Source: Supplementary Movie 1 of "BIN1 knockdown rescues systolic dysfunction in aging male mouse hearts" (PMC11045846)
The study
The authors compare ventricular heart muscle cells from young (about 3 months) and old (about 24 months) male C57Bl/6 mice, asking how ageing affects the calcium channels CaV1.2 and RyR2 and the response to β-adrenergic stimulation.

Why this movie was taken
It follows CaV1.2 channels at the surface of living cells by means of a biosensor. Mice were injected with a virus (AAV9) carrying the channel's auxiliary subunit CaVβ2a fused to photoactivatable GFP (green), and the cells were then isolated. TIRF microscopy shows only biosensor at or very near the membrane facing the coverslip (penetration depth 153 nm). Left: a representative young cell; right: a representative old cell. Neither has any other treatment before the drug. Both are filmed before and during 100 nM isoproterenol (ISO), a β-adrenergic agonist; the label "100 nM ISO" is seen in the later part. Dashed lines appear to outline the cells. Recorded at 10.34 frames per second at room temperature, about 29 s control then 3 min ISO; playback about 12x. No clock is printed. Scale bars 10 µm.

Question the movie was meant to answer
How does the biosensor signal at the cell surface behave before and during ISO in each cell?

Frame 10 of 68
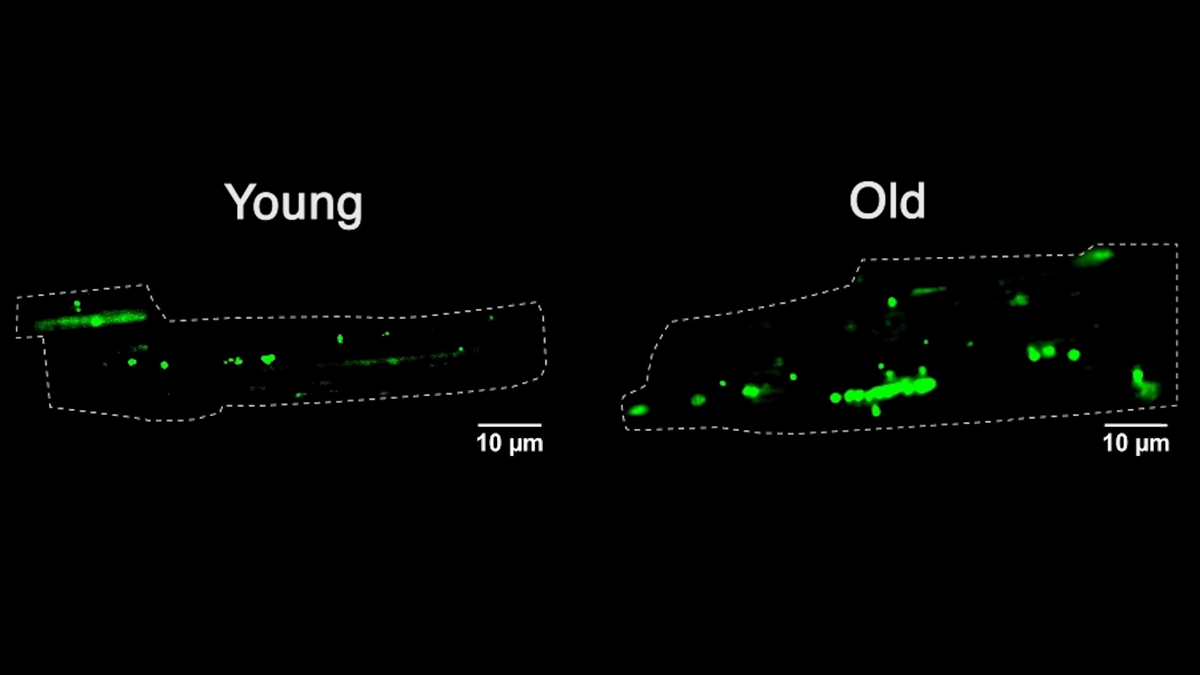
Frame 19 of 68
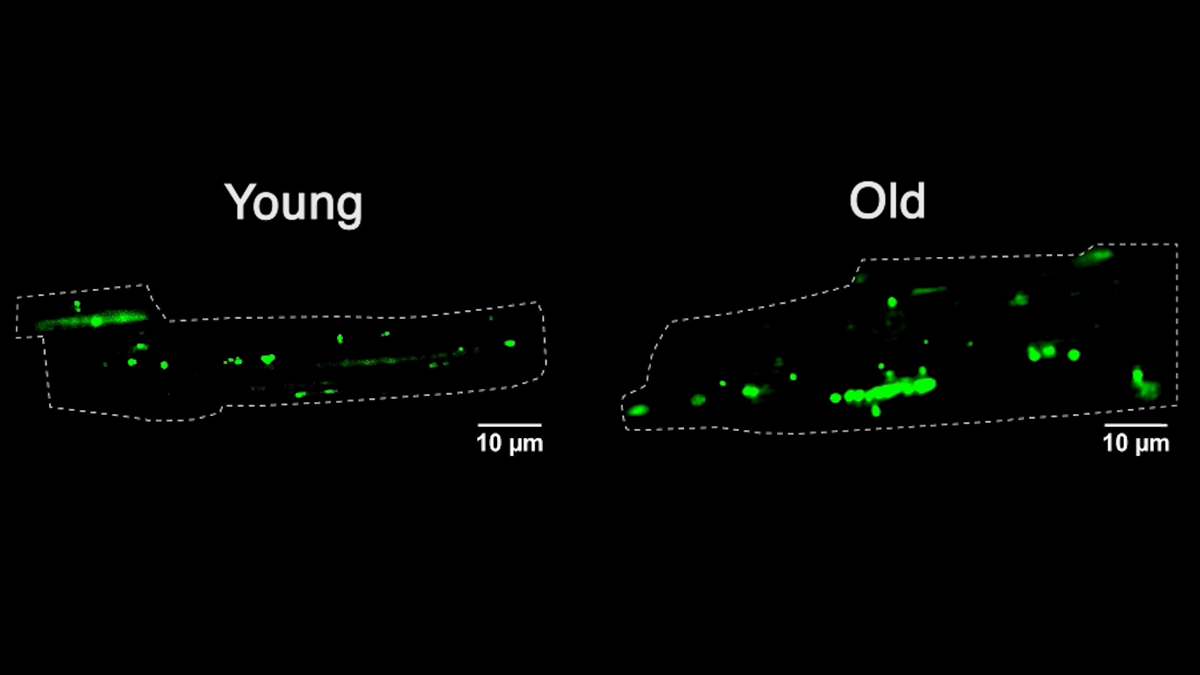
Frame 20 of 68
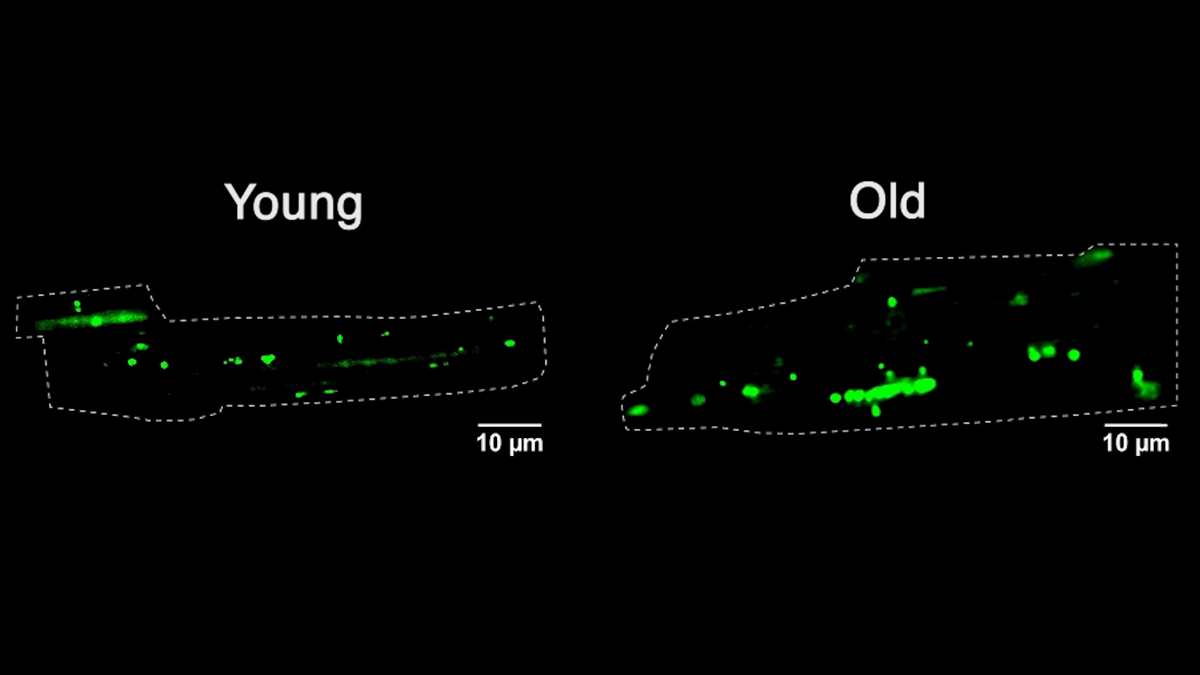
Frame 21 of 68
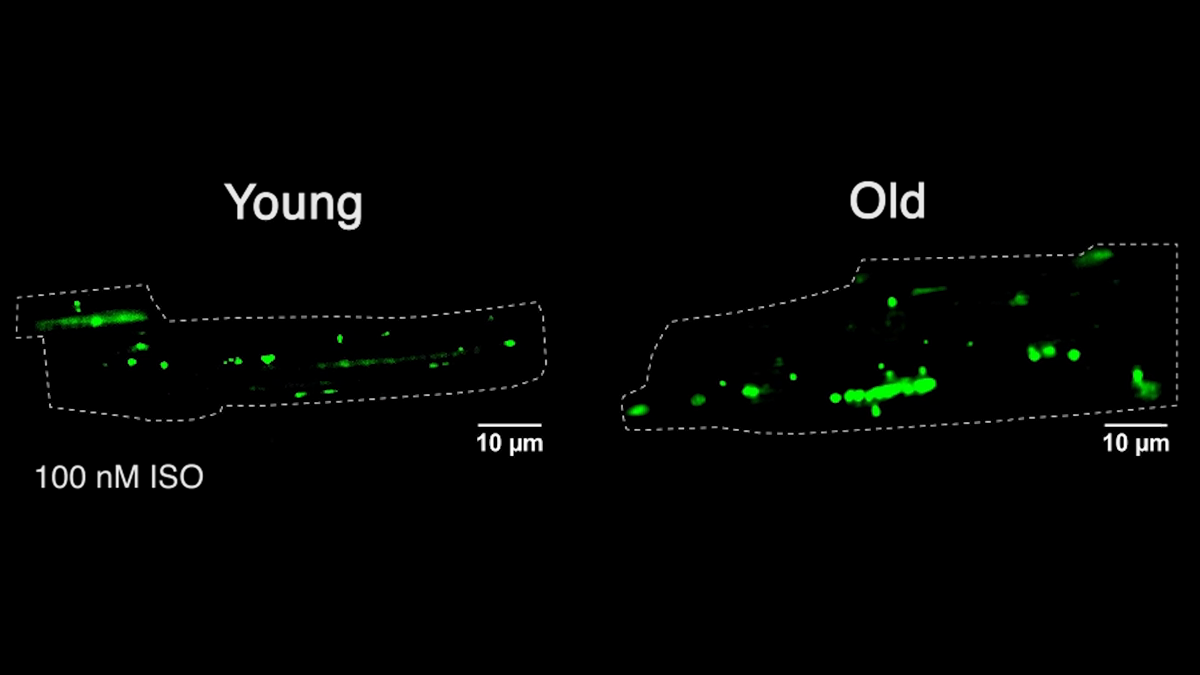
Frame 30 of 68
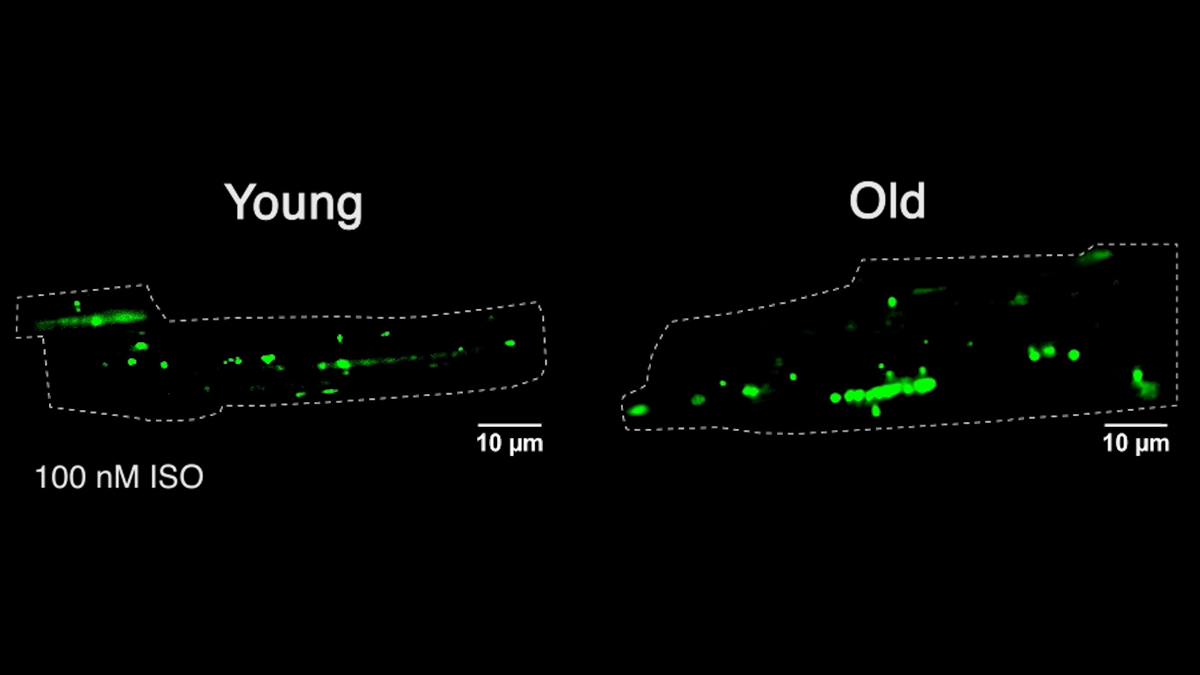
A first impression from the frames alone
Early new puncta are short-lived while several original puncta last the whole movie. The lower-edge puncta (from about frames 10-12) and the far-end punctum (from about frames 14-16) brighten, hold, and have largely faded by about frames 50-57. The mid-left lower punctum appears by frame 25 and fades by about frame 54. Several puncta present at frame 1 survive to frame 68 under the same illumination. This suggests two pools: a stable one, and a newly delivered one with a dwell time of about 1.5-2 min. If so, ISO or basal delivery may produce mainly temporary residence near the surface, perhaps docked endosomes or channels quickly retrieved, and a net rise would depend on continued delivery. Some later puncta persist to the end, but the movie stops before their lifetimes can be known.

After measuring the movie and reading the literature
New channel spots: half fade, half stay
In one young heart cell, 7 of 13 newly arrived calcium-channel spots vanished during the film but 6 stayed to the end and 2 of 7 original spots vanished too, and spots of matched brightness fared alike, so this film does not show a separate short-lived class of new spots.

No control exists for cause: the paper has one movie, with one young and one old cell, and no membrane marker, fixed cell or dynamin block. What follows describes spot fates in one young cell only.

The question was whether clusters that arrive during the film are short-lived while those present at the start are stable. The named arrivals and departures are real, four of four. They rise from black, stay 17-29 movie frames at half height and fade to a tenth of peak while original neighbours still hold about four fifths of their signal.

The generalisation fails. With one rule for all spots, 7 of 13 newcomers were lost and 6 lasted to the end, several as early as the faders; 2 of 7 originals were lost. The difference leans the reader's way but is not significant (p 0.12-0.44 across thresholds). It is nominally significant at some thresholds only if the bright upper-left bar is counted as many independent originals. The test the reader named as refuting was then run: among spots with peak brightness of at least 200, 1 of 7 newcomers and 1 of 6 originals were lost; all seven dimmer spots, six of them new, were lost. Spots present at frame 1 are also a long-lived sample of any mixed population; simulation gives such a contrast in 19-64% of runs with varied lifetimes, though in only 2-4% if all spots share one mean lifetime. Mixed lifetimes are likely; a newborn pool is not needed.

Place and brightness sort the fates better than age. Seven of seven spots at the lower edge or right end were lost against 2 of 13 elsewhere; the cut was post hoc, though it survives a search-adjusted permutation (p=0.002). Newcomers dominate both the edge and the dim class, so these factors remain entangled. The upper band brightens as the lower dims and fixed spots shift up late, so slow rolling remains possible. Endocytosis, undocking and lifting are untested.

The source paper plots these spots as start-to-end classes. Its Fig. 3a class map marks the mid-left spot as inserted, although it is gone by about frame 60; by eye the panels match frames 1-14 and 44-53. Lifetimes are left open by the authors. Times in seconds are unsafe, and an effect of ISO on lifetime cannot be tested.

The nearest opened paper, PMC8197997, already reports whole clusters arriving and leaving with this biosensor. Only a one-cell count, and a caution about two-window scoring, remain new.

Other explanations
1. Changed contact with the coverslip (slow tilt or roll), about 25% as a main contributor. For: lower band falls (17.8k at f20-35 to 4.3k at f50-57) while the upper band rises (22k to 46k); persistent puncta shift up by as much as 1.2 px late. Against: the lower band returns to 12.9k at f58-68 as spots appear further in; spots start at different times. No reference channel, so untested.
2. Two pools, stable originals and short-lived newcomers, about 7-10%. For: 7/13 v 2/7 lost. Against: p=0.12-0.44, 6 of 13 newcomers survive, equal loss when bright (1/7 v 1/6) or interior (1/7 v 1/6).
3. Length bias (part of the best explanation): spots present at f1 over-sample long lifetimes. In simulation one population with varied lifetimes gives at least this contrast in 19-64% of runs, but identical mean lifetimes only 2-4%; so some heterogeneity is suggested.
4. ISO effect: newcomers first bright by f20 (before the label) 5 of 7 lost, after it 2 of 6 lost. Later ones have less time to be lost, so an ISO effect on lifetime is untestable here.
5. Bleaching as sole cause about 5%: too slow for the faders beside their neighbours, though saturation hides some and the black cut-off sharpens loss.
6. Spliced frames: one-frame jump at f24 in the old panel, irrelevant to slow traces.

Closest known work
Nearest opened: PMC8197997, same group's review: same biosensor in adult mouse myocytes, ongoing rapid insertion and removal, often of whole clusters; says no lifetimes are reported in adult cardiomyocytes. Same event; what remains new is only a descriptive count of spot fates in one cell.
PMC6407617 (opened): kiss-and-run and kiss-and-linger of CaV1.2 vesicles under TIRF in tsA-201 cells. Same temporary residence; other cell type, no ISO.
PMC6135870 (opened): surface CaV1.2 internalised with tau 7.5 min in HL-1 cells; bulk surface label, slower than the stays here.
PMC8769284 (opened): review; ISO insertion time courses at single sites with this biosensor; no original-versus-new comparison in passages read.
PMC11804677 (opened): ISO superclustering and 14-3-3; no lifetime passage found.
Not readable: Ito 2019 (PMC6462464); del Villar 2021 was not returned by search. Both may contain similar traces, so novelty is judged cautiously.

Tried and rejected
Drift: phase correlation under 0.8 px. Sideways movement: fixed kymograph streaks. Bleaching as sole cause. Spreading on fading: none for far-end (2.6 to 2.0 px) or lower-edge 2; late rises for lower-edge 1 and mid-left come from neighbours. Age-only account: not significant in main cell and absent when brightness or place is matched. Distance to outline: p=0.12, unreliable mask. My first report gave fade times of 14-31 frames from peak; the table in a check gives 19-39 for the four named spots, now corrected. First crop missed the cell and one script failed; both redone.

